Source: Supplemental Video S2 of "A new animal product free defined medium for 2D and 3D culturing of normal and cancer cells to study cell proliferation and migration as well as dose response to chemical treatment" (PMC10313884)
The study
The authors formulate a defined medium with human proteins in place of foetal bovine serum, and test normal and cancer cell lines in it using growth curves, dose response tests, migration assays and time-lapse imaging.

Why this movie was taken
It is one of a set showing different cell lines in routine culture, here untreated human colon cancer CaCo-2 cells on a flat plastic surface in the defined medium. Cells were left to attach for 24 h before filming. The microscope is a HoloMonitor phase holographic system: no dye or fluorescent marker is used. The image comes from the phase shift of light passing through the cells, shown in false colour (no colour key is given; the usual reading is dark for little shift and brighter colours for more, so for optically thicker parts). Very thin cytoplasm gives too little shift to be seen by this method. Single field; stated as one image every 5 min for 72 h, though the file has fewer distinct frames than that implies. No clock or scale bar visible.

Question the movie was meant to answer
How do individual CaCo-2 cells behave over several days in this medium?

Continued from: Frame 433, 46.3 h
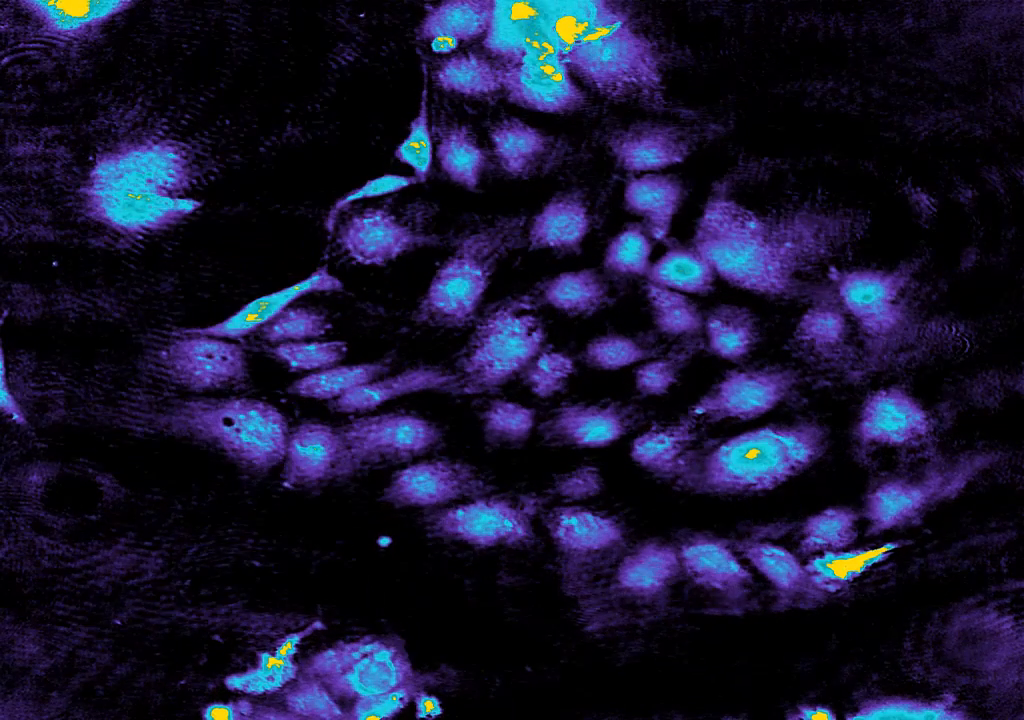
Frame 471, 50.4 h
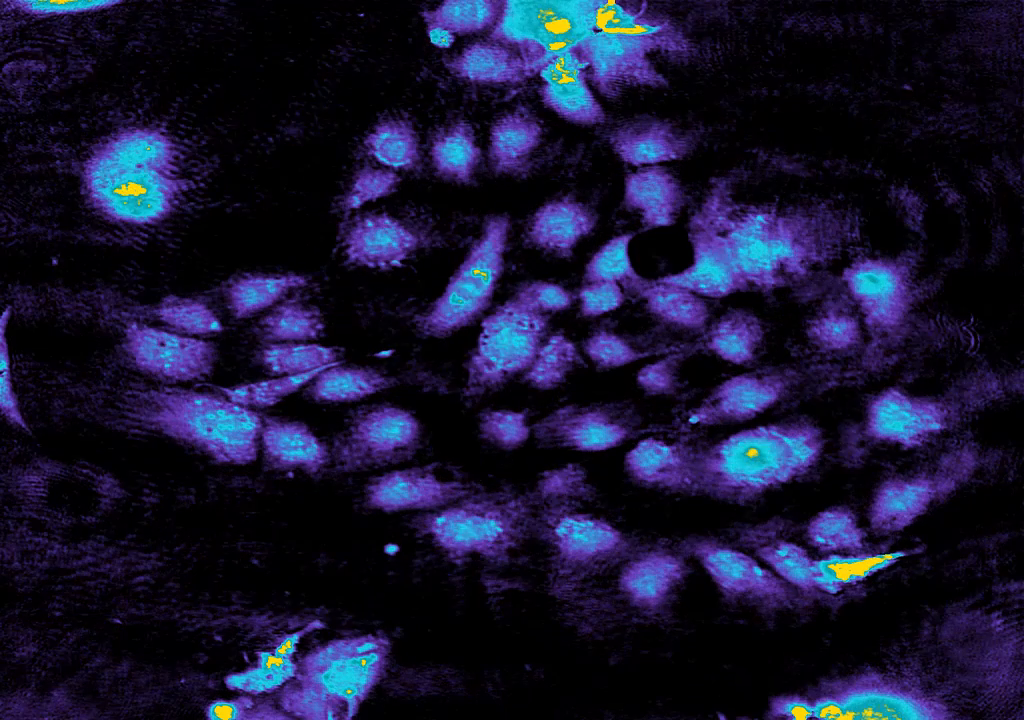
Division continues at the island's upper-left margin. The second tethered spindle splits by 47.8 h into two dense bodies joined by a thin arc, which then part and flatten by 50.4 h. It therefore followed the first spindle through mitosis, with tethers probably acting as retraction fibres; the earlier narrow pair has also spread. An interior cell rounds at 48.2-48.9 h around a narrow dense bar, probably its chromosome plate, and splits by 49.3 h. Nearer the margin, another thickens at 49.5 h, then elongates with paired dense bars from 49.7 h, likely separating chromosomes.

Between the two compact upper-right daughters, a small gap widens into a smooth, round opening by 48.3 h and persists. As the daughters flatten around it, tension along their edges probably rounds it, though a fluid-filled pocket between sister cells would look the same here. Unlike the earlier gap, it is not closing quickly.

The left-edge cell loses its large visible vacuole between 49.0 and 49.7 h, perhaps by emptying or shrinking, and stays spread. A narrow neighbour stretches a tail whose tip appears detached by 50.4 h, though an invisible thin strand may still connect it.

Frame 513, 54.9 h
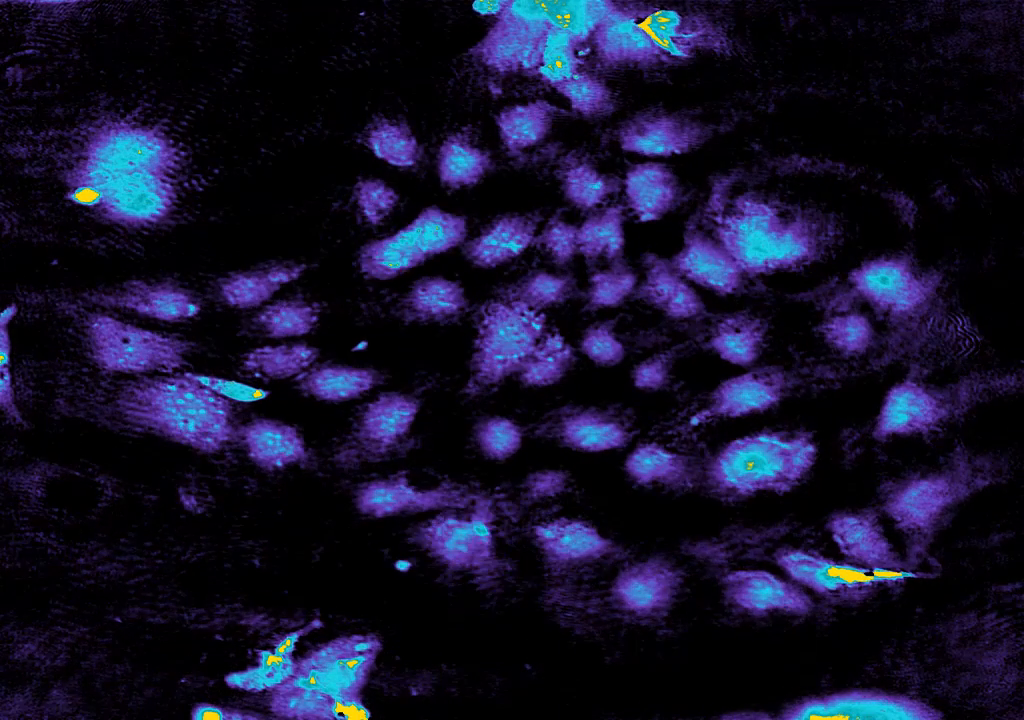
Division continues inside the island. The elongated cell near the upper-left margin keeps its dense bars apart and becomes two spreading cells by about 51.4 h, confirming mitosis without full rounding. The cell beside it compacts at 51.0 h, stretches, and by 52.6 h has probably left two daughters, one next to the cell that borders the round opening. That opening widens until about 52 h, then narrows as neighbours flatten into it. At 54.9 h it is roughly half its largest size but still open, so it is repaired far more slowly than the earlier gap.

A well-spread cell farther left contracts into a thick, smooth rod by 54.9 h, possibly entering mitosis. The tailed left-edge cell shortens into a dense spindle from 52 h, leaving its tip behind, so adhesion probably failed; mitosis or early death remains possible.

At the lower border of the large thick mass, an elongated body cleaves within about 13 minutes at 51.2 h. The lower part flattens into the sheet while the upper stays piled against the mass. Cytokinesis or release of a piled-up cell would both fit. In the isolated cell, a dense body shifts to the edge and protrudes, perhaps an extruded fragment or a small attached cell.

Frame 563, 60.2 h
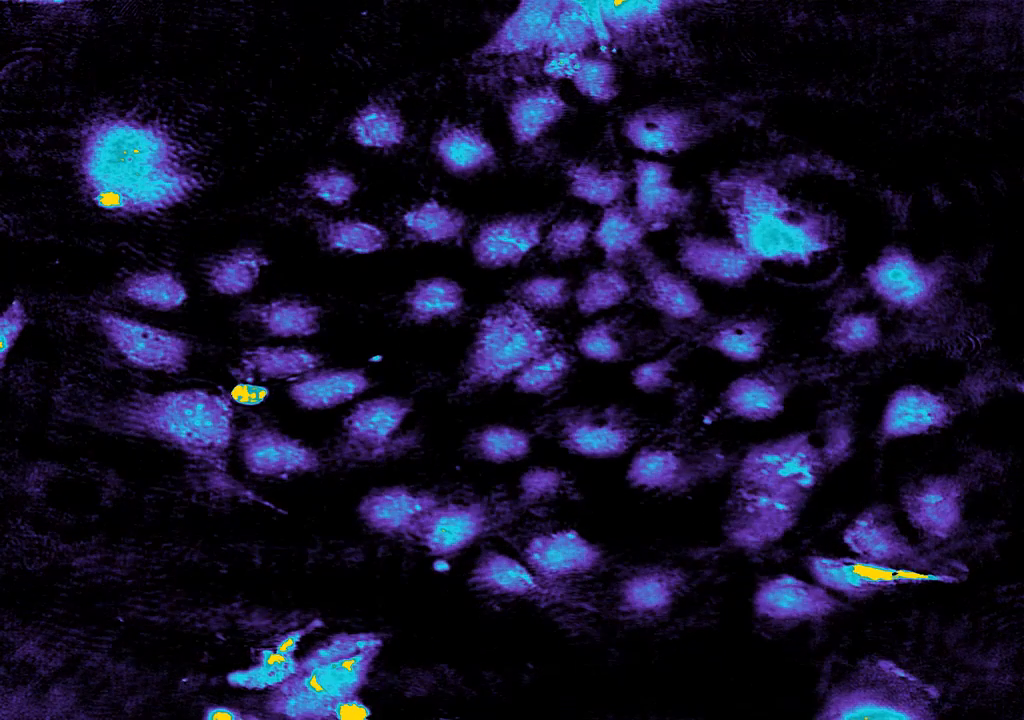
Division still expands the island, and the margin gives its clearest example yet. A spread lower-left cell contracts into a thick, tethered spindle by 55.5 h, holds two well-separated dense bodies by 56.6 h, and is two cells by 56.8 h, joined by a thin bridge until about 57.6 h. Both flatten by 60.2 h, supporting retraction fibres as anchors during mitosis. The rod at upper left gives two spreading cells by 55.3 h, confirming it was mitotic. The round opening finally shuts near 59 h, as its neighbours keep flattening.

The left-edge spindle instead shrinks between about 56.5 and 59 h into a small, very dense body that neither divides nor re-spreads, so death after failed adhesion is now likelier than mitosis.

Deeper inside, a large cell keeps a dense centre until 58.7 h, then flattens within about 40 minutes, and two dense patches lie apart by 60.2 h. Delayed division fits, but so does mitotic exit without cytokinesis, and the patches may not be chromosomes; no daughter boundary is clear yet.

Small dark holes appear in several otherwise spread cells, probably vacuoles.

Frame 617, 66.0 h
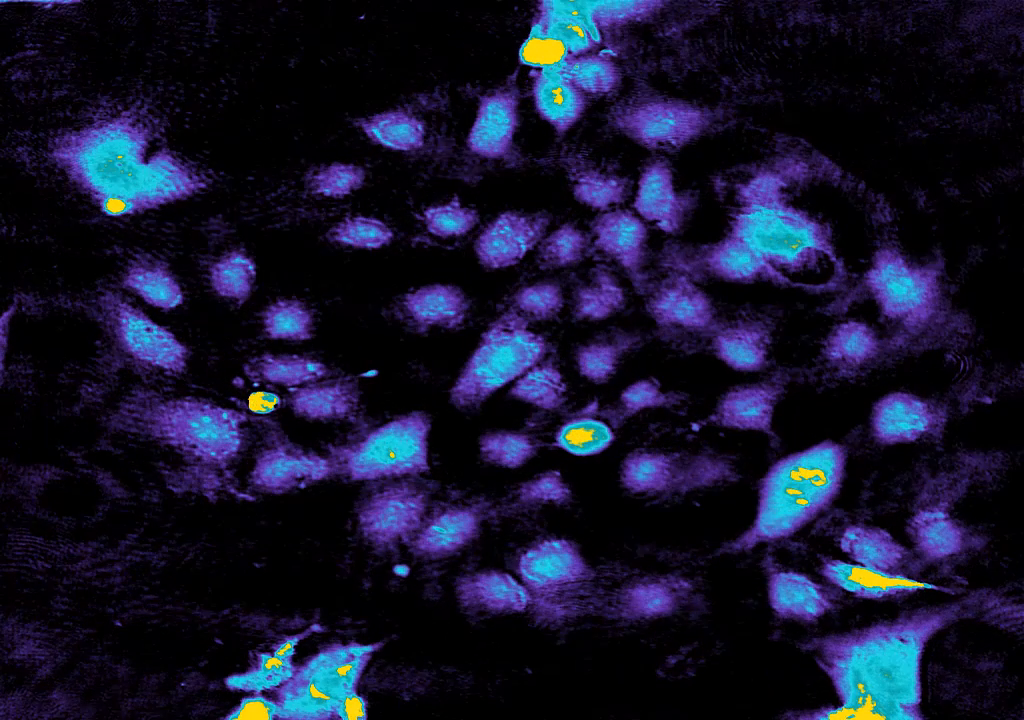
Contraction now dominates, and no division clearly finishes. An interior cell elongates and thickens from 62.1 h, then by 64 h becomes a smooth, compact oval, with a very dense centre and fine tethers by 65.4 h. This is probably mitotic rounding, though early death cannot be excluded before it splits. A second, to its left, flattens at 63.4 h, then thickens into an angular body that may be following it.

The large cell with two dense patches forms no furrow. It narrows into a thick, tapered body as its patches come closer, making failed cytokinesis, and so perhaps a binucleate cell, likelier than delayed division. A cell with two nuclei, or one lobed nucleus, only now preparing to round would look similar.

At the upper margin, a spread cell loses its lamella by 61.2 h and becomes a dense rounded mass by 63.9 h. The two cells below it stretch and shift, one trailing a tail and thickening against the mass, which suggests pulling through cell contacts, or directed migration. The lower-right corner cells also contract but stay tethered.

The left-edge dense body never re-spreads and gains small fragments beside it, supporting death.

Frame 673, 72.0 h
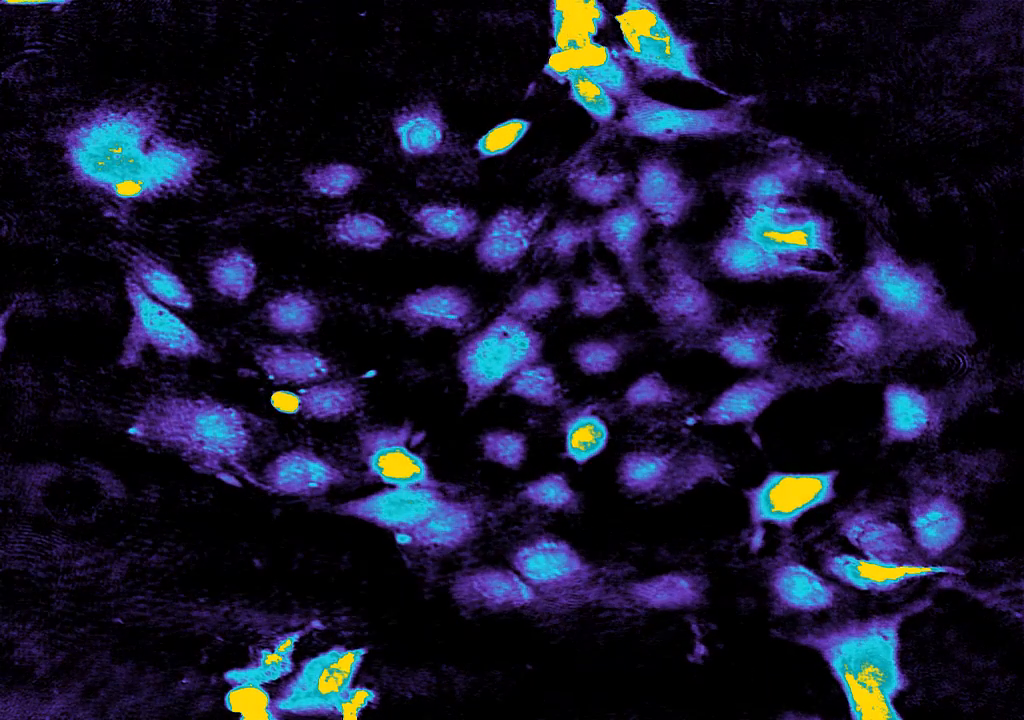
The island shifts from growth to contraction: several cells round up, yet none visibly divides. The interior oval stays dense and compact to 72 h, about eight hours, whereas earlier divisions finished in about one to three. Mitotic delay or early death is therefore likelier than the ordinary mitosis I proposed. The upper-margin cell that rounded first also stays unsplit, and two cells beside it condense by about 68 h. The thick, tapered lower-right cell condenses from 67 to 68 h, its two patches merging into one dense body, and does not split; the angular interior cell rounds only by 70.5 h, so it could still be in normal mitosis.

Fine tethers show that these cells keep some anchorage. Beside the lower-right cell, a wide gap remains between taut neighbours, and another opens at the upper margin by 70 h as cells there thicken and stretch, consistent with tension outpacing adhesion. Depleted nutrients or growth factors may contribute, but this is a guess.

Most interior cells stay spread. The left-edge dense body only drifts, further supporting death.

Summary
CaCo-2 cells in this field build an epithelial island by spreading, dividing and staying close to their neighbours, probably through cadherin contacts, with integrins holding them to the plastic. At 0 h about 25 cells form the island; by 72 h its count has about doubled, and the area its cell bodies span has grown roughly fourfold. Spreading dominates the first 9 h. About 30 likely divisions follow one another from about 5 to 57 h, most of them after 26 h, and this number accounts for the growth in cell count. A cell thickens, often held by tethers, cleaves within minutes, and its daughters usually re-spread within hours. Some cells divide with little rounding.

Division repeatedly pulls cells off the plastic, and adhesion then restores the sheet. A gap opens near 27 h as three neighbouring cells divide, and largely closes by 29 h; a rounder one between two daughters, clear by 48 h, shuts only near 59 h. One left-edge cell probably dies between 56 and 59 h. After about 57 h no division clearly finishes: several cells become compact without splitting, and unclosed gaps remain at 72 h, although most interior cells stay spread.

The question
The movie answers the question partly. Individual cells mostly attach, spread, move short distances with their neighbours and divide; comparing 0, 28.3 and 54.9 h shows this growth. Margin divisions at 41.8 h and 55.5–57.6 h are the clearest single-cell examples. Behaviour varies: the isolated cell stays thick until about 33.5 h but is broadly spread by 39 h, while the strip at the lower right margin stays contracted from 20 h on. The 72 h frame shows compact cells of unknown fate, so sustained health is less certain. A frame about every 6 min is enough to see most splits, but overlap and invisible thin cytoplasm limit lineage tracking. With one field and no serum comparison, the movie cannot attribute any behaviour to the medium.

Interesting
1. Several cells round up late without dividing, two of them for about eight hours, just when completed divisions cease. Mitotic arrest, early death or nutrient depletion could explain this. The prolonged rounding is well supported; its cause is not. Longer filming with a DNA label and a caspase reporter, with and without medium renewal, would separate these.

2. Some divisions look abnormal. The vacuolated left-edge cell splits from one mass into three bodies at 36.4 h, and all three re-spread. The right-margin cell furrows at 18.0 h but its halves then rejoin into one body. A large interior cell shows two dense patches from 60.2 h without a furrow, then rounds. Multipolar division and failed cytokinesis could generate aneuploid or binucleate cells. I am fairly confident of the first two, less of the third, where the patches may not be nuclei. Labelled histones, tubulin and membrane would test all three.

3. Gaps in the sheet open beside dividing cells and close at different speeds, while the late ones, beside cells that stay rounded, persist. Repair may therefore depend on daughters re-spreading, so that cells stuck in the rounded state leave holes. I am fairly sure of the opening and closing, but not the mechanism. Actin and E-cadherin imaging, traction-force measurements and a block to mitotic entry would test it.

